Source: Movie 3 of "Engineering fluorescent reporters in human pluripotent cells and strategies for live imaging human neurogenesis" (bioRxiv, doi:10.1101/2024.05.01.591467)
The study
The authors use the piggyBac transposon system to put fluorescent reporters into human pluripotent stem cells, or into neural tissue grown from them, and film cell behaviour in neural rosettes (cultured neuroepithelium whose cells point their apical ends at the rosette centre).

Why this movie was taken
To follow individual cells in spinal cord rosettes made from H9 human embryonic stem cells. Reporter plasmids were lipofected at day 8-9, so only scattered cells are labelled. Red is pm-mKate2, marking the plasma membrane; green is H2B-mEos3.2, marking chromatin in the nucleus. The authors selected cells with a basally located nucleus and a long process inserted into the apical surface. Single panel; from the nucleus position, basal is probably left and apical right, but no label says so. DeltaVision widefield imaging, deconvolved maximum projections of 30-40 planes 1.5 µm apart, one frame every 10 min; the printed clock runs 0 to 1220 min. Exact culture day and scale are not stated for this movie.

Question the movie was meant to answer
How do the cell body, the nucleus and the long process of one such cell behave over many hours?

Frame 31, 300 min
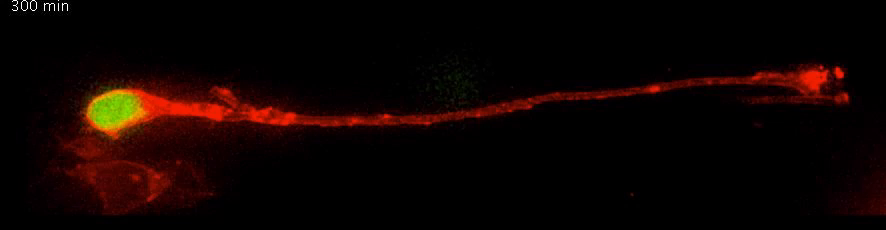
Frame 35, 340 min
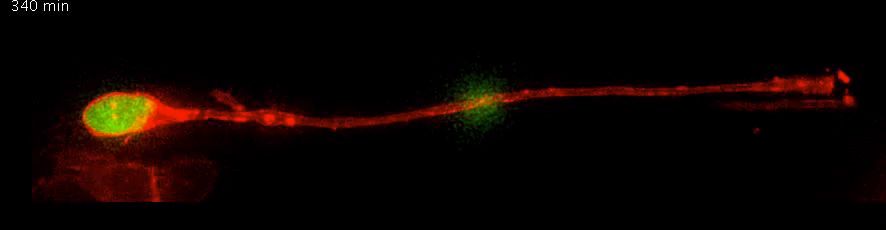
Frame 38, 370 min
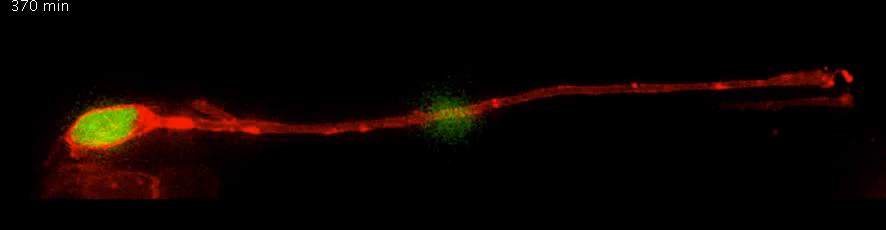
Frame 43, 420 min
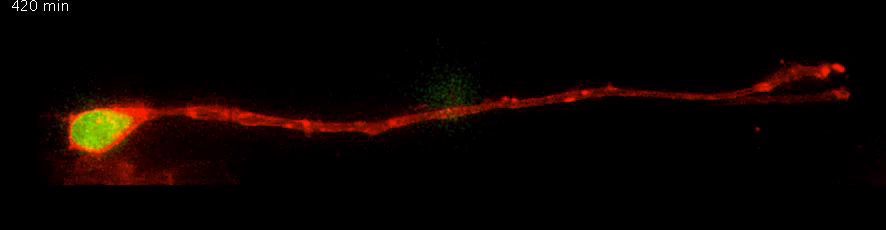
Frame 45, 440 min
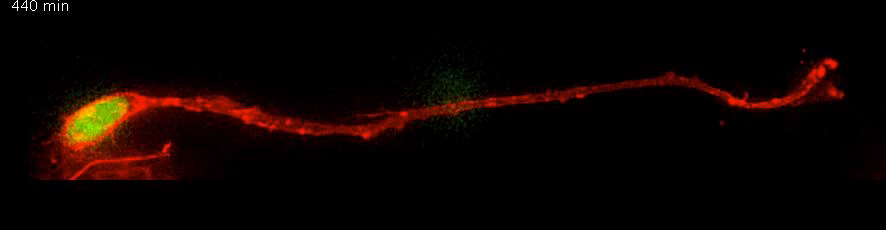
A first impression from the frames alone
The shed cap, not the process end, does most of the moving: it drifts sideways along the apical side for hours. Seen: the cap separates by about 150-170 min and is still a compact bright body at 1220 min. Judged by eye on the contact sheets, its lateral spacing from the neighbouring tip roughly doubles between about 270 min and 860-900 min. The process end keeps about the same spacing from that tip as the endfoot had at the start. This revises the earlier note that the end slips toward the neighbour. Inference: a fragment loose in a lumen should jump or vanish between 10 min frames. Slow, steady drift over many hours suggests it is tethered to the apical surface, perhaps through inherited junctions, and carried by neighbours' apical remodelling. Known: apical abscission in chick cord sheds apical membrane. The long residence and drift of the remnant are not explained by the background.

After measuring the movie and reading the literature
Shed cell tip lingers and shifts for hours
In one filmed human neural cell, a piece pinched off its inner tip stays beside the tip for over 12 hours and ends nearly twice as far, in the flat image, from a neighbouring cell's tip; why it moves was not tested.

This rests on one cell and one abscission. The tests that would settle mechanism, the 3D stacks and a junction or apical-membrane label, are not available.

A labelled human spinal cord cell ends in a bright cap beside a dimmer neighbouring tip. The claim was that the cap separates at 150-170 min and then drifts sideways for hours.

The cap persists. I found it in 76 of 76 frames from 470 to 1220 min, with tracks checked by overlay. Its projected spacing from the neighbour rises from 26.5 px at 360-420 min to 49.1 px at the end, about 6 to 11 µm on a scale estimated from Fig 3G. After 860 min all 36 usable frames exceed the largest value before 430 min; so does cap-process distance. Process-neighbour spacing exceeds its earlier maximum in none, though it rises to 33 px at 660-700 min before returning.

Two parts of the claim fail. A notch appears by 140-160 min, but the cap is continuous with the process at 430-450 min and link brightness drops from 0.43-0.51 to 0.12 of peak by 470 min. Fig 3H, matched by shape, agrees. Higher link values at 700 and 720-750 min, when the cap was mostly dim, leave a late thread possible. And the drift is not steady: spacing grows at 2.8 px/h to 890 min and then fluctuates without trend. The neighbour supplies most of the early widening; the cap moves mainly at 800-930 min.

The cause is open. The first reader argued that a loose body would jump. In Movie 5 a luminal spot stays within 14 x 8 px in 18 of 18 frames over 85 min, so slow motion does not imply a tether, although that spot is actin-labelled, cortical and unidentified. Tilt also counts against a purely lateral reading: the cap dims at 730-740 min while the process tip stays bright, and nucleus-tip length correlates negatively with spacing (r -0.50). But length changes under 5% and is 739 px when spacing peaks.

The paper reports the abscission and shows 80 min of it; I found nothing on the particle's later fate in text or figures seen. The nearest paper opened, Kasioulis 2017 (PMC5653239), shows abscised particles and withdrawing processes in chick. What remains is a single human case of long persistence, with the process end staying within about 6-7 µm. Movie 5's cortical cell withdraws within tens of minutes, but cell type and label differ and it is again one cell. A modest extension of a known event.

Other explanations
Rivals 1 and 2 are the two forms of the general account and share its 0.6.
1. Junction-tethered remnant carried by neighbours' apical remodelling (first reader). For: residence, bounded distance after 900 min. Against: motion not steady; no junction label. About 0.2.
2. Passive trapping in a narrow or viscous lumen. For: in Movie 5 a bright luminal spot is found in 18 of 18 frames over 85 min and stays within 14 x 8 px (x 84-98, y 74-82), so slow bounded motion is not evidence for a tether. Against: that spot is F-tractin, in cortex, of unknown nature. About 0.4.
3. Projection effect from tilt or depth as main cause, about 0.2. For: cap dims to 82-122 of ~235 at 730-740 min while process tip stays at 232-242; nucleus-tip length falls from 749 px (470-590 min) to 722 (1090-1220) and correlates negatively with spacing (r -0.50). Against: length changes under 5%, it returns to 739 px at 860-950 when spacing is largest, and process-neighbour spacing does not rise.
4. Fragment stuck to or engulfed by an unlabelled neighbour: not excluded, about 0.1.
5. Still joined by an undetected thread: possible until about 750 min; later bottleneck is about 0-0.09 in usable frames. About 0.05.
6. Belongs to another cell: contiguous at 430-450 min and marked in Fig 3H. About 0.05.

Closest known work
Nearest opened: PMC5653239 (Kasioulis 2017; passages). Chick and mouse neuroepithelium; chick apical abscission with thinned membrane bridge, abscised particle at the apical side, withdrawing process. Same kind of event. Left as new here: one human case with the particle followed 12.5 h and its displacement measured; I found neither in the passages read.
PMC7252506 (Toro-Tapia and Das 2020; opened, passages): chick; most ciliary membrane shed, a retained Arl13b particle followed as the process withdraws. Differs in following the retained part.
Das and Storey 2014, the original description, was not retrieved; known through citations only.
Abstracts only: PMC7108746 (stepwise delamination, ratcheting endfeet), PMC5945229 (apical area reduction before delamination), PMC11776279 (shed prominin vesicles).

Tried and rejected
Frame drift: inter-object distances cancel translation. In-plane rotation: full 2D cap-neighbour and cap-process distances also rise, so rejected. Duplicated frames: none (minimum mean difference 2.7 grey levels).
Tilt: not rejected; measurements both ways are in rival 3.
Steady drift: rejected for 900-1220 min.
Mean-squared displacement: cap-neighbour exponent 0.47, process-neighbour 0.60, cap-process 0.90; noise (95% step 7 px for cap-neighbour) prevents separating tether from confinement.
My first Movie 5 spot search used the wrong rows; repeated correctly in a check.
A third dim apical spot (frames 1-17, then under about 25 grey levels) may be another object lost from focus or cleared; it gives no support for general persistence.
Cap integrated intensity falls about 30% by the end, non-monotonic.

